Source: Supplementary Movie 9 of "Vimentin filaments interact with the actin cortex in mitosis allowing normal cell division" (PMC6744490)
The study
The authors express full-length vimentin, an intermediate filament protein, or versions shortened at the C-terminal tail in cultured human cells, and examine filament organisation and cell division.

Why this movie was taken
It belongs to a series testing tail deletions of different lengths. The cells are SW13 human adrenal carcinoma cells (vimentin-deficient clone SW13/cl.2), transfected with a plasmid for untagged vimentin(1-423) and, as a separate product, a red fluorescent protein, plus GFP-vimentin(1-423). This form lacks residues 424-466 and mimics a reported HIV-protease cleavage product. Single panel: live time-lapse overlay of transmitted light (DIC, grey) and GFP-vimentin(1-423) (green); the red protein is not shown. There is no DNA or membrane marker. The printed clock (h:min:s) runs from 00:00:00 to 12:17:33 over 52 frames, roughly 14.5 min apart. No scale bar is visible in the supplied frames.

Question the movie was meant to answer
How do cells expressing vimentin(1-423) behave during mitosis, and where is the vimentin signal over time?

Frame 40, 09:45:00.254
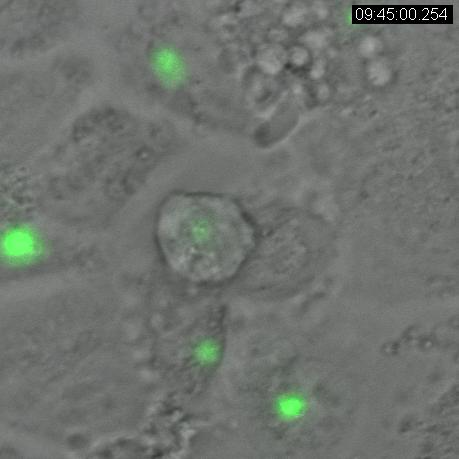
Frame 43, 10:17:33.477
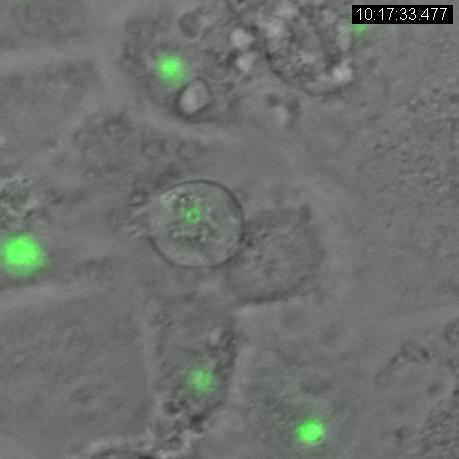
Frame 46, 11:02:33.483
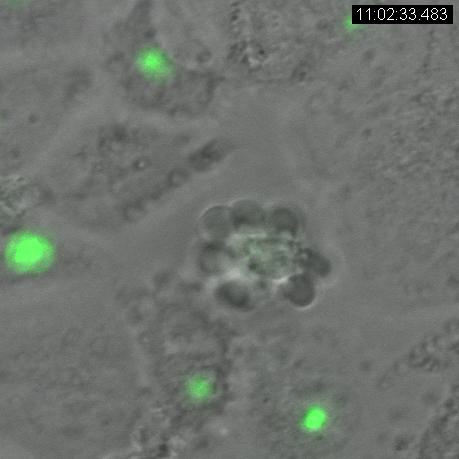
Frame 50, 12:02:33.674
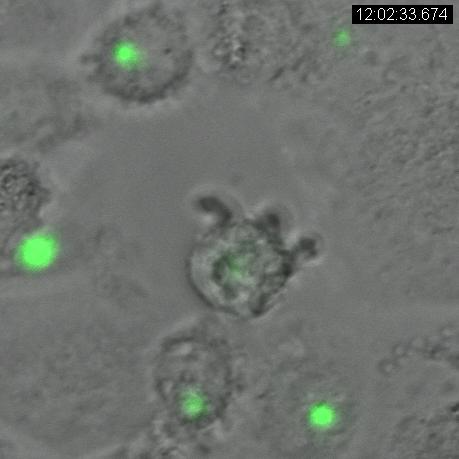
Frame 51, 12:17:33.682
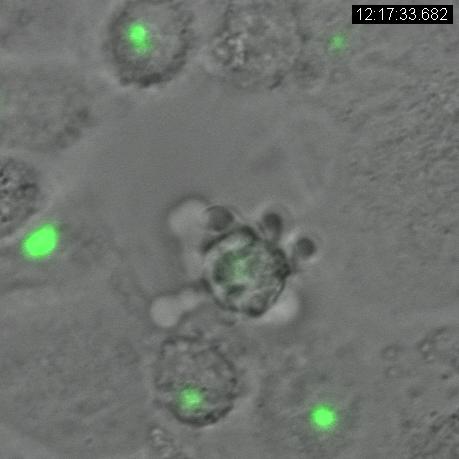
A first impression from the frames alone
Two touching cells are replaced by one blebbing body, and the neighbour is not seen again. Seen: from 10:02 to 10:47 a rounded labelled cell abuts a separate flat cell whose convex edge sharpens and which has short processes on its far side at 10:47. At 11:02 a single blebbing body carrying the GFP lies where the neighbour was. By 11:47 the surrounding area looks bare, and at 12:02 the body is about as wide as the original sphere alone. Dark, rounded compartments lie beside the GFP inside it at 11:47 to 12:17. The notes assume recoil onto a neighbour hidden underneath. Inference: the neighbour may instead have detached, been engulfed (cell-in-cell), fused, or been the source of some of the blebs and the later pale lobes. If so, the mitotic-catastrophe reading of this body would be mixing two cells.

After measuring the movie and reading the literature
A dying cell lands on its vanishing neighbour
In one cell pair, within a single 15-minute gap, a long-rounded cell starts blebbing and shifts almost a full cell width onto an unlabelled neighbour, after which only one body is visible, and the movie cannot show whether the neighbour was covered, lost, swallowed or never a separate cell.

What cannot be settled comes first. To say why the neighbour disappears needs a membrane label, a count of nuclei, a z-stack, or frames within the 15 min gap. None is available. This is one pair of cells.

What is seen. Until 10:47 a labelled cell, round for almost eleven hours, touches a flatter cell without GFP. At 11:02 there is one blebbing body. The labelled material moved 77.5 px, about 0.85 of the sphere's diameter, while five other labelled spots moved 3-12 px. It stopped 17 px from the neighbour's centre. The observation is confirmed.

Which cell is which. The neighbour has no GFP above background in 6 of 6 frames. The sphere kept its radius in 26 of 26 sampled frames, and its rim was complete at the contact. Two cells are therefore likely, but a thin lobe of the same cell is not excluded. Total green is similar before and after, so the labelled cell is in the final body, and its death by blebbing stands.

Evidence against my own reading. I first thought the neighbour was pulling in before the death. Its edge did sharpen, about twofold in depth, but its far edge moved back and forth and its width did not shrink. Nor is the site shown to be empty: body and blebs cover the outline at 11:02, and later only 25-140 px can be tested, which look no barer than before. I could not measure a reliable size for the final body.

Preferred account, about 40%: the dying cell let go and came to rest on an adhering neighbour, which is hidden in or under the clump. Detachment, a lobe of the same cell, engulfment and a double death remain open. Pale lobes are no evidence for a second cell; other dying cells have them.

Repeats. In 3 of 3 comparison deaths (Movie 3, Movie 10 and an earlier one here) the flat neighbour stayed visible.

The paper. Figure 7d shows this cell at 0:00, 3:45, 6:30 and 12:15, leaving out the time with the neighbour. Supplementary Figure 3, the text and the peer review file do not address it. The nearest known biology is entosis driven by mitosis (PMC5505699), where entry is shown; here it is not.

Verdict. A real, unreported ambiguity in one published example: its last panel should not be read as the anatomy of one cell. It is weak evidence for new biology.

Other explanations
(a) Neighbour detached and left the field or focus: about 22%. For: far-side processes at frame 45 and a 15 min gap. Against: no floating round cell was noticed; width not shrinking beforehand. (b) The 'neighbour' was a spread lobe or failed daughter of the same cell, so there was only ever one cell: about 18%. For: it emerges from beneath the sphere and vanishes together with it. Against: complete dark sphere rim at the contact, constant sphere radius, no GFP; a thin lobe could meet all three. (c) Engulfment or cell-in-cell: about 10%. For: smooth pale rim around the darker GFP core at frames 49-51. Against: blebs are fully outside in the first joint frame; a single dying cell can look so; no second nucleus can be counted. (d) Both cells died and both supplied blebs: about 8%. Not excluded; but the pale lobes need no second cell, since similar ones appear around other dying cells (frame 12 here; Movie 10). (e) Fusion: about 2%; no feature supports it.

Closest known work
Source PMC6744490 (passages read): same cell, called mitotic catastrophe; neighbour not mentioned. Nearest by biology: PMC5505699 (passages read), entosis driven by mitosis in adherent cells; same are a rounded mitotic cell and an adherent neighbour; different, entry is followed and shown there, while here no entry is seen and blebbing is already under way. PMC6695441 (passages read): ordinary cells engulf necrotic cells; shows plausibility only. PMC10165398 (passages read): interphase cells losing adhesion round and leave retraction fibres; resembles the neighbour's processes at frame 45, but shrinkage here was not confirmed. PMC12528690 (passages read): dying adherent cells contract and retract; no landing on a neighbour in the passages read. PMC9816111 (search result only): cell-in-cell with lengthened mitosis in mouse brain. Left as new: only that this published example of catastrophe contains an unresolved second outline.

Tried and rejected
My first report said the neighbour was drawing in before the death; five-fan rim and width measurements did not support that, only the sharper edge. Texture segmentation of the body merged halos, blebs and nearby cells. A second circle fit failed on the blebbing body, on Movie 3, and even on the intact sphere at frame 43 (radius 34 px, against 45 px by the first fit), so it is discarded; no volume argument is made. Unmasked footprint texture (3.3-3.8 against 5.0-5.6 before) seemed to favour an emptied site but includes halos, and the masked test has too few pixels and leans the other way. Literature searches for vimentin or SW13 with cell-in-cell returned no paper linking them.

